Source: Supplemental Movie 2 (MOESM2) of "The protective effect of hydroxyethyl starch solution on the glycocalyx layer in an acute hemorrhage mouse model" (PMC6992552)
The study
The authors remove blood from anaesthetised male BALB/c mice, replace it with saline, albumin or hydroxyethyl starch (HES130) solution, and ask how each fluid affects the glycocalyx, the layer coating the inner surface of blood vessels, and leakage from vessels. Skin vessels are viewed in the living mouse through a window in a dorsal skinfold chamber.

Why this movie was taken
It is one of three clips following fluorescein-labelled HES130 (FITC-HES130), at 15, 60 and 120 min after it was given; this is the 60 min clip. It is a single greyscale view of the microcirculation by intravital fluorescence microscopy; brighter grey should mean more labelled starch. No vessel is identified by a label. Whether this mouse had been bled is not stated. The movie has 68 frames; frame interval, clip duration and scale are not given, and no clock or scale bar is visible in the first and last frames.

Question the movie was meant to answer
Where is the labelled starch in and around the small vessels one hour after it is given, and does its distribution or the blood flow change during the clip?

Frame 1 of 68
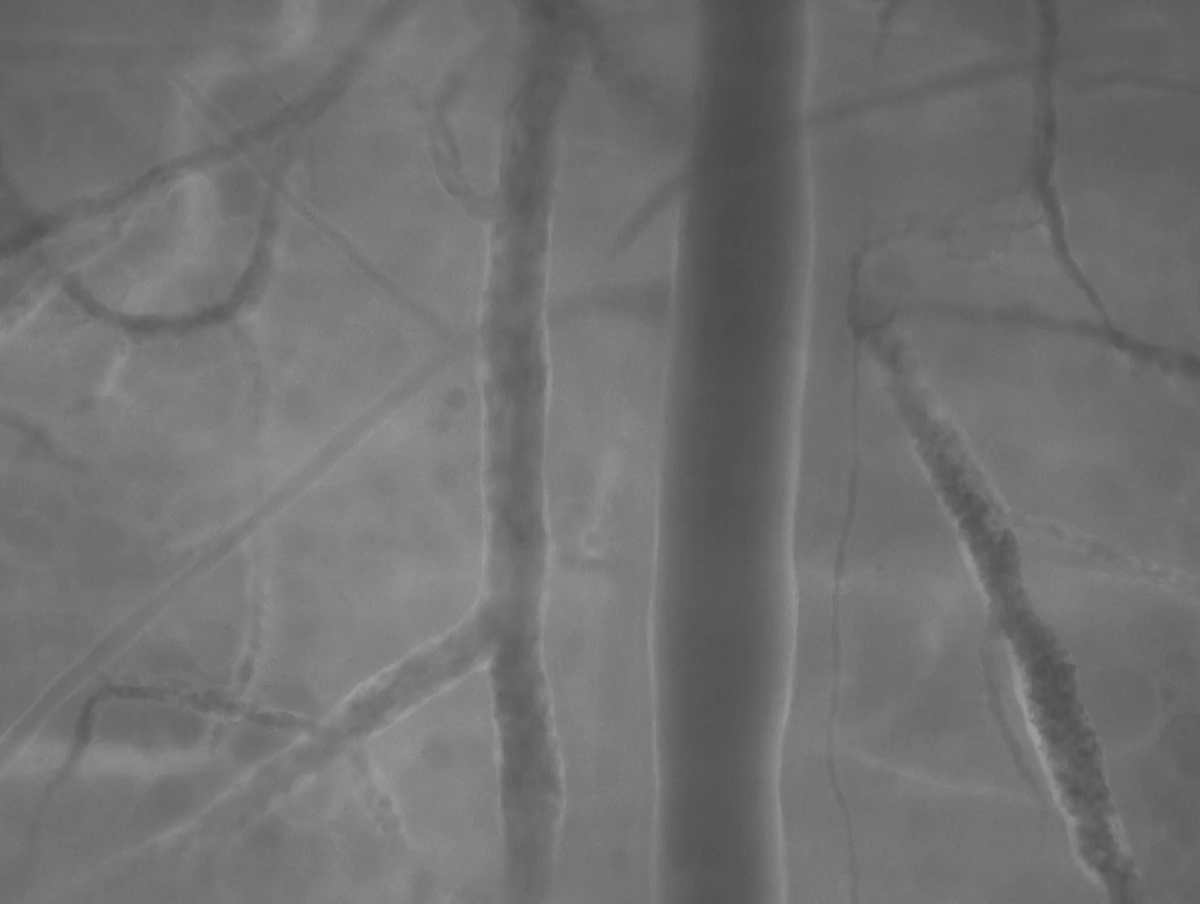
The living mouse skin is supplied by a network of arterioles, capillaries and venules. Blood carries red cells in plasma, and the endothelium, coated by its glycocalyx, holds back most large molecules. HES130 is a plasma expander, so the experiment asks how well this barrier retains the labelled starch an hour after dosing, and whether blood still flows.

At this moment the lumens of most vessels are darker than the tissue around them. Red cells probably cause much of this, since they exclude the starch and their haemoglobin absorbs light, so a dark lumen does not mean plasma free of FITC-HES130. Thin bright margins flank the widest vessel and its narrower neighbour, fitting labelled plasma in the cell-poor layer next to the wall, though starch in the glycocalyx or just outside the wall could look similar. The diffuse tissue signal may include leaked starch, but autofluorescence and out-of-focus light could contribute, and there is no pre-dose frame for comparison.

The widest vessel's smooth lumen suggests red cells blurred by fast flow. The granular column in the oblique vessel beside it suggests slow or stalled, perhaps aggregated, red cells. A single frame cannot establish flow, and vessel types remain unassigned.

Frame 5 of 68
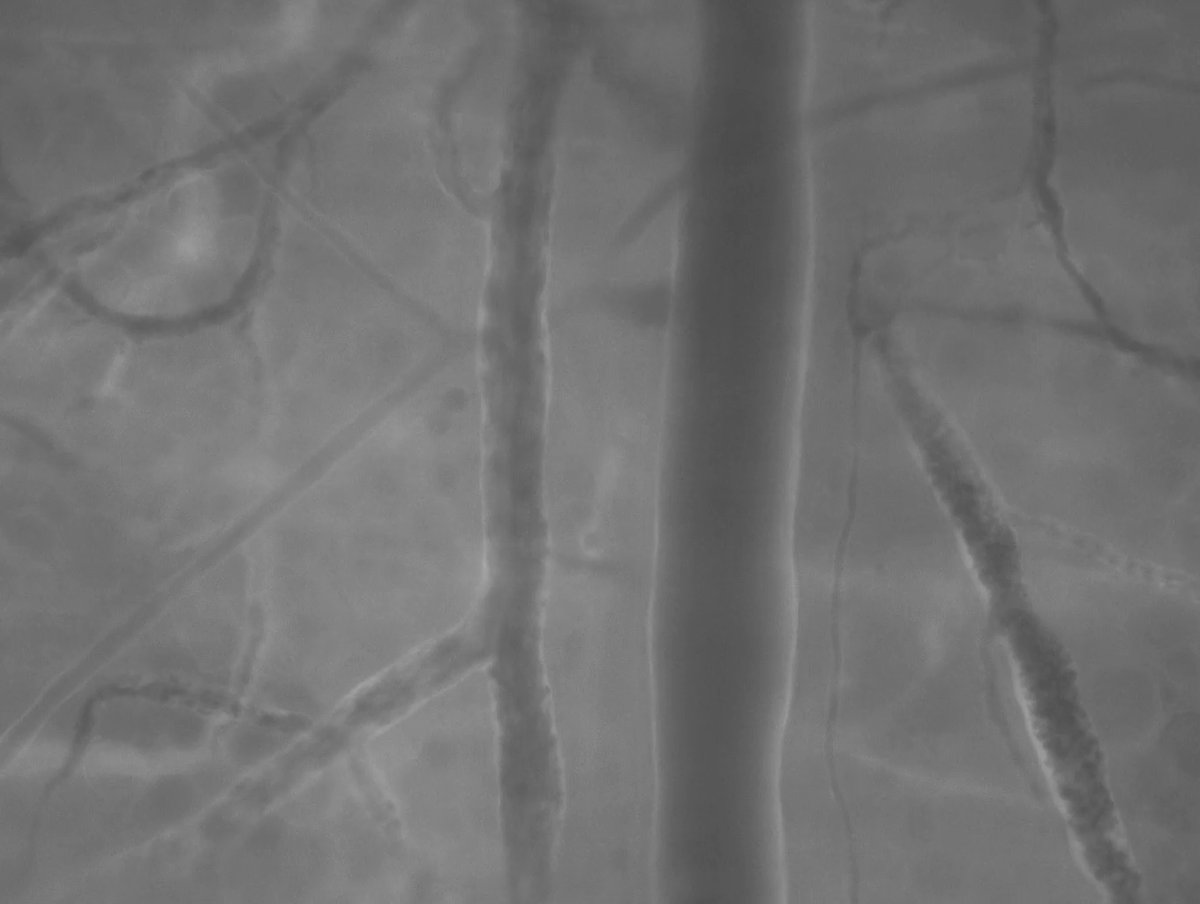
Blood is moving through most of this network, and it converges on the mid-sized vessel. The dark, streaky red-cell pattern in the side branch shifts toward the mid-sized vessel, while the pattern in the mid-sized vessel shifts away from that junction toward the slender branch's end. Side branch draining into trunk fits a collecting venule. The short branch abutting the widest vessel is uneven: its dark content looks concentrated near the wide vessel and sparser farther out, which fits intermittent supply, though this branch lies out of focus.

The oblique vessel is slow but not stalled. Above its narrow waist the red-cell grain creeps toward the upper tip, while below the waist it creeps the opposite way, each by less than a tenth of the step taken in the mid-sized vessel. Red cells in the fine vessel joining at the waist move inward, so blood probably enters there and divides. The widest vessel stays smooth, compatible with fast flow but not proof of it.

The bright margins persist with no clear outward spread of FITC-HES130. Over this short, untimed interval, that neither shows new leakage nor excludes slow or earlier leakage.

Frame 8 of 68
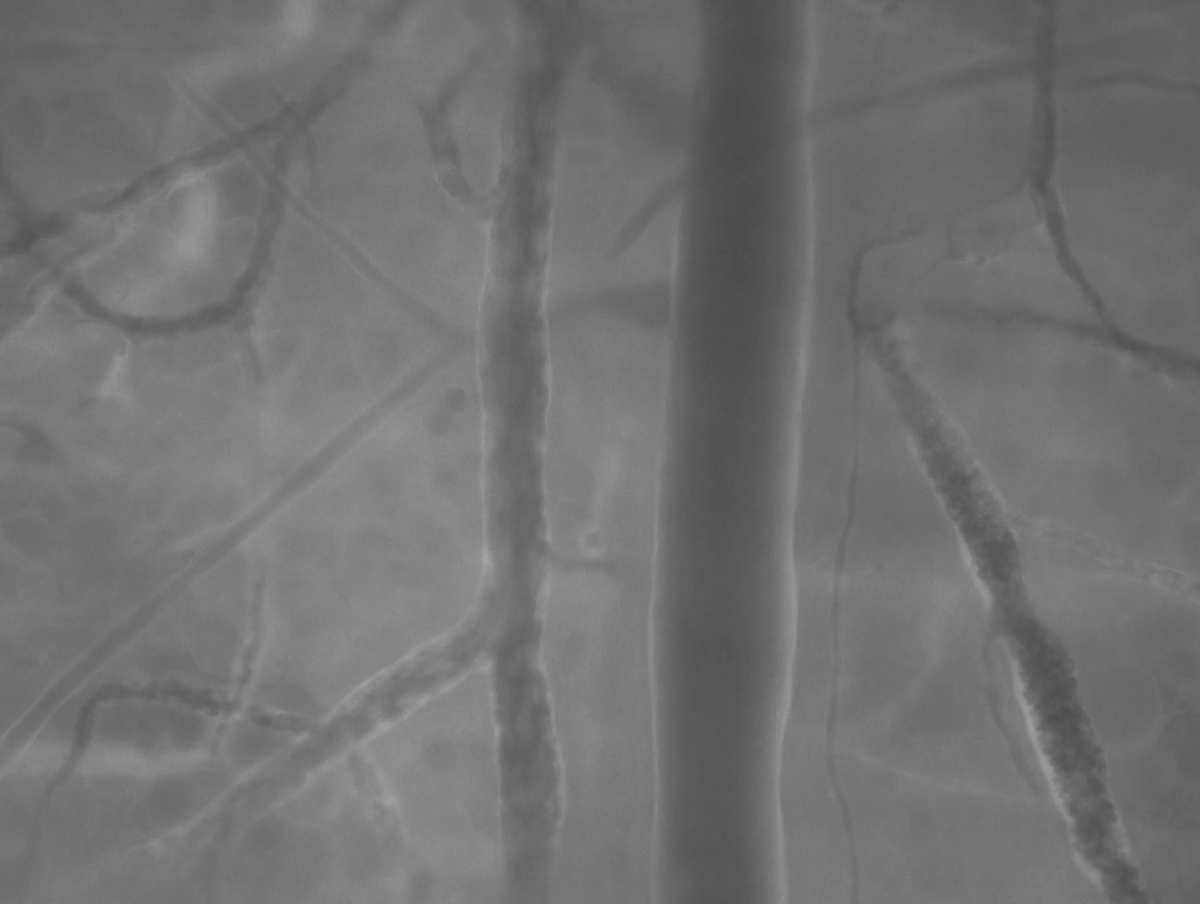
Red cells are being redistributed among the smallest vessels while plasma channels stay open. The slender branch joining the upper part of the mid-sized vessel begins as a pale, outlined lumen with few cells; a dark column then appears at its far, forked end and extends toward the junction. This order suggests red cells draining into the mid-sized vessel, which would fit a venule, though the frame spacing leaves direction tentative. The short branch beside the widest vessel also refills, its dark column now reaching almost across to the mid-sized vessel. Such uneven filling is common where capillaries share red cells unequally at branch points and flow fluctuates.

The pale lumen before refilling was no brighter than the surrounding tissue. This supports red cells as the main cause of dark lumens, but it does not measure plasma FITC-HES130, because a thin vessel adds little signal over the background. Wall margins and diffuse tissue signal show no sustained change, so no new leakage is evident.

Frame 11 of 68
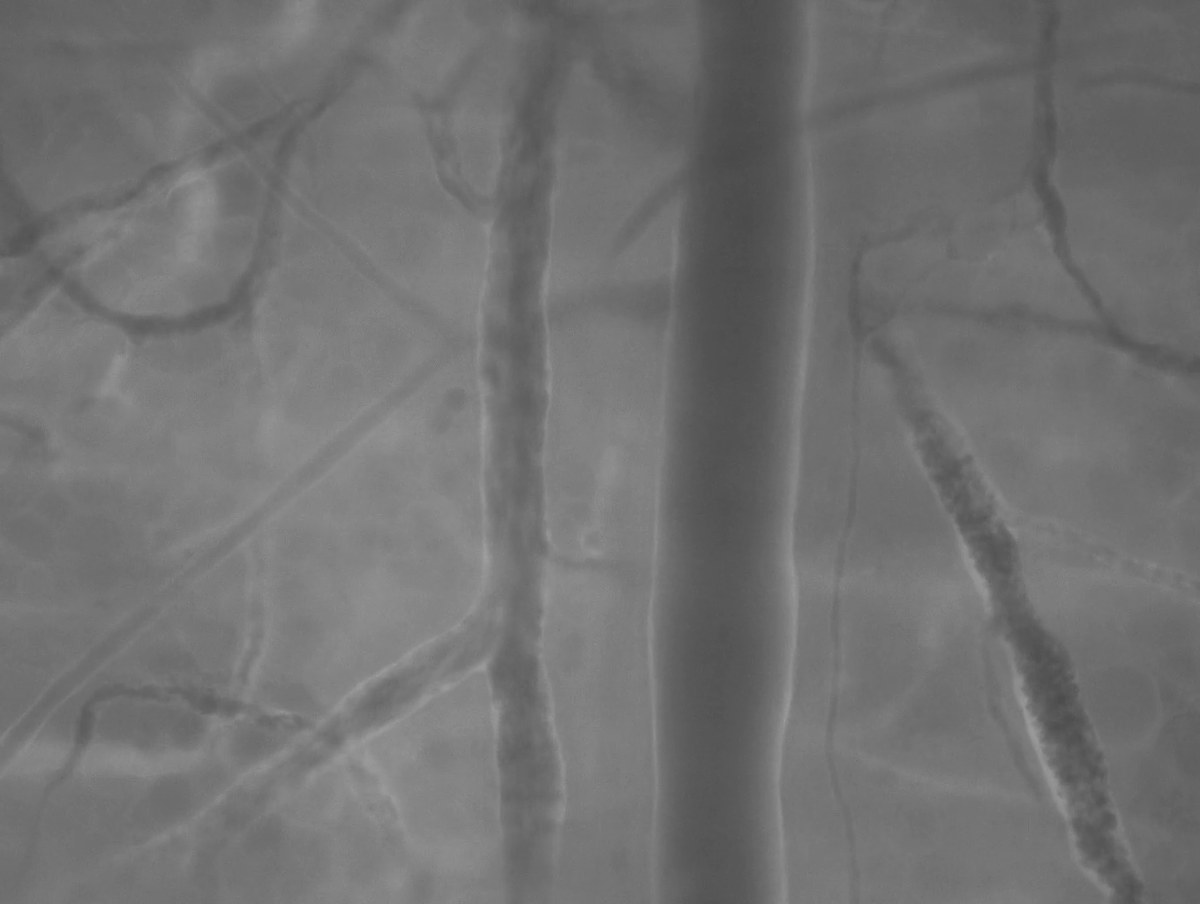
Red-cell supply to the smallest vessels remains intermittent. The column that had filled the slender branch of the mid-sized vessel thins and becomes patchy over these frames, so that refilling was a passing train of cells. The cells could have drained into the mid-sized vessel, but which way they left cannot be read, so the venule suggestion stays tentative.

In the lower side branch, patchy red cells with pale plasma gaps give way to a more continuous dark core between pale margins, still moving toward the mid-sized vessel. This fits a cell-rich stretch arriving, its cells travelling near the axis as red cells do in other small vessels, with labelled plasma probably contributing to the margins. The granular column in the oblique vessel keeps its outline while its grain goes on creeping both ways from the waist, so slow flow refreshes its cells without changing its shape.

FITC-HES130 shows no new halo or spread outside the walls, even where red cells come and go.

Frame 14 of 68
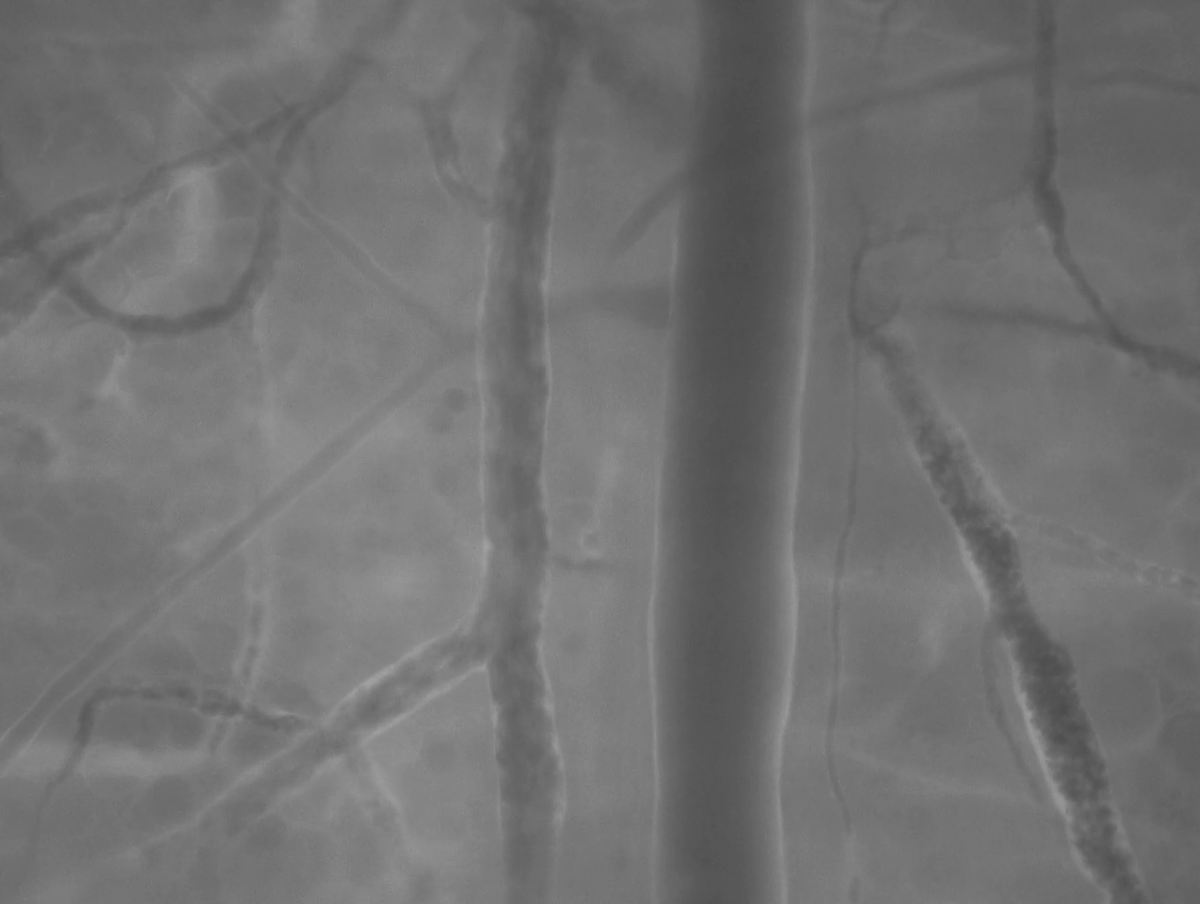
Red cells keep arriving in uneven batches, and in the smallest vessels they travel almost one at a time. The thin capillary rising from near the lower side branch held one short dark segment near its lower end. It now carries a broken chain of dark segments, with pale gaps between, that moves steadily upward, away from the side branch and toward the looping vessel's network. This fits near single-file red cells separated by plasma, as is usual in capillaries, and shows that this capillary is not draining down toward the side branch.

The side branch's dark core gives way to a paler, more even lumen, then a mottled, cell-rich column returns as far as the junction. Its supply therefore fluctuates rather than settling into the continuous core noted earlier. In the thread-like capillary between the widest and oblique vessels, a bright gap enters the red-cell column at the edge of the view, probably labelled plasma. The oblique vessel's grain keeps creeping both ways from the waist, far more slowly than blood in the mid-sized vessel.

FITC-HES130 shows no lasting change: the bright margins vary slightly as cells pass, but no halo spreads into the tissue.

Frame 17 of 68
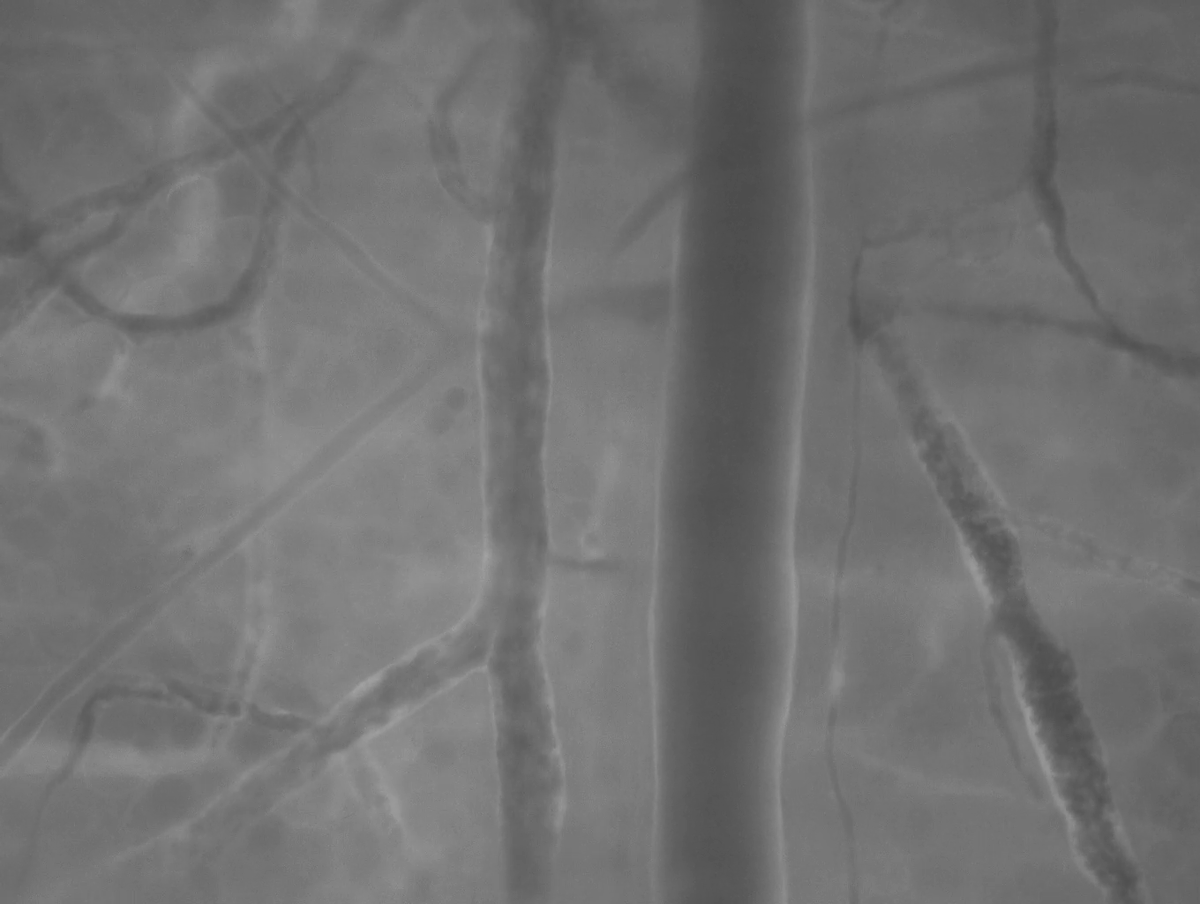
Blood in one of the thinnest capillaries now shows a direction. In the thread-like capillary between the widest and oblique vessels, a pale gap in the red-cell column shifts steadily toward the oblique vessel's narrow upper end, and dark cells refill the segment behind it. The steady steps suggest continuous flow that way, roughly ten times faster than the creep of cells in the oblique vessel, though the frame spacing is unknown. The gap is probably cell-free plasma. It ends up brighter than the tissue beside it, which fits FITC-HES130 still circulating at one hour, although a passing white cell or optical edge effects could also look pale.

Other small vessels keep exchanging red cells unevenly. The capillary rising from near the side branch loses most of its dark chain, while the slender branch of the mid-sized vessel fills again. In the oblique vessel the upper grain also creeps toward the tip, so thread-like capillary and upper oblique vessel converge there.

The label forms no new halo outside any wall, so leakage during these frames is not evident.

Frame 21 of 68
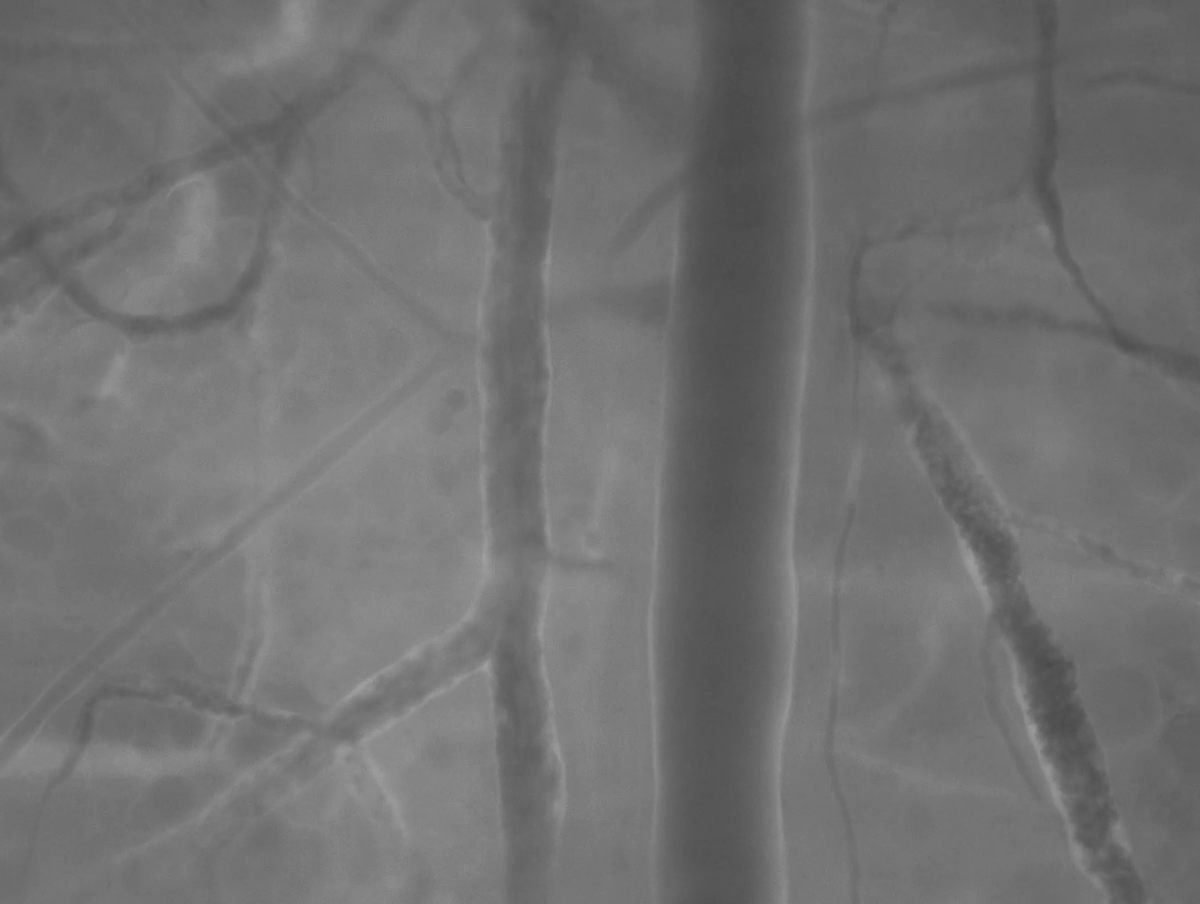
The thread-like capillary keeps flowing toward the oblique vessel's upper end. Its pale gap advances by a similar step in each frame and has covered about a third of the capillary's visible length since the last note, while red cells close in behind it. Because the gap stays discrete and moves with the column, a fixed optical edge effect is unlikely. Labelled plasma remains the likeliest content, but a white cell with plasma ahead of it is still possible. The steady pace suggests a sustained pressure difference along this capillary, though speed cannot be calculated.

Supply elsewhere is less even. The slender branch of the mid-sized vessel has thinned again to an outlined, forked lumen with few cells, and the side branch exchanges dark clumps for paler stretches near its junction. Unequal sharing of red cells at branch points probably contributes. The oblique vessel's grain still parts at the waist and creeps toward both ends.

FITC-HES130 forms no new halo around these walls, whether red cells or plasma fill the lumens.

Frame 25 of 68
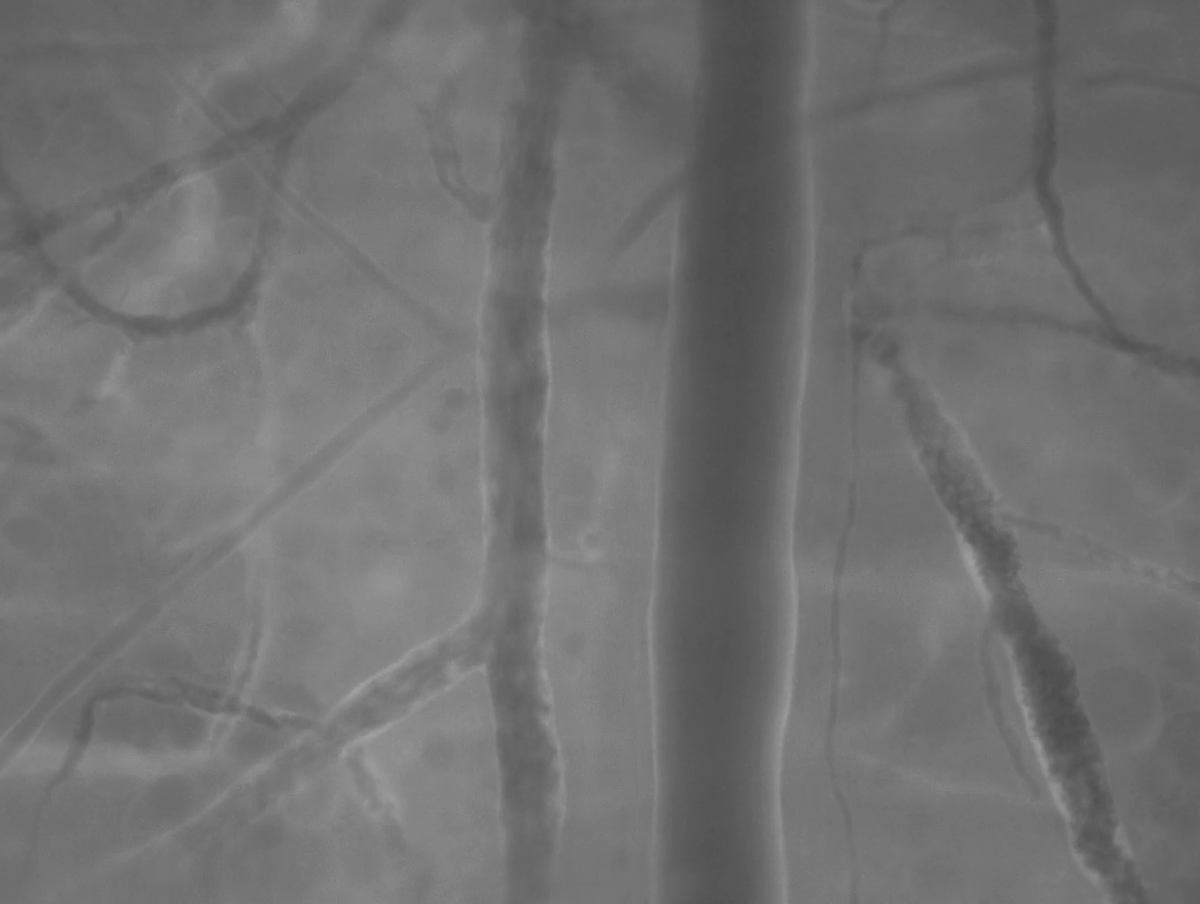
The pale gap in the thread-like capillary has completed its run to the oblique vessel's upper end, and an unbroken column of red cells now fills the capillary behind it. This confirms sustained flow into that junction. The blood does not turn down the oblique vessel, whose cells are creeping up toward the same point; instead the hooked channel above the junction loses its dark cells and pales as the gap arrives. It is therefore probably one outlet, carrying on the same labelled plasma.

A rounded dark body stands out at the oblique vessel's tip. It is probably a small cluster of red cells carried up by the slow flow of the oblique vessel; a white cell is possible. Two streams meeting at one narrow outlet would make cells bunch there.

In the slender branch of the mid-sized vessel, the far end clears while dark cells remain nearer the junction. This modestly favours drainage into the mid-sized vessel. The side branch stays mottled as cells and plasma pass.

FITC-HES130 shows no new halo around these vessels.

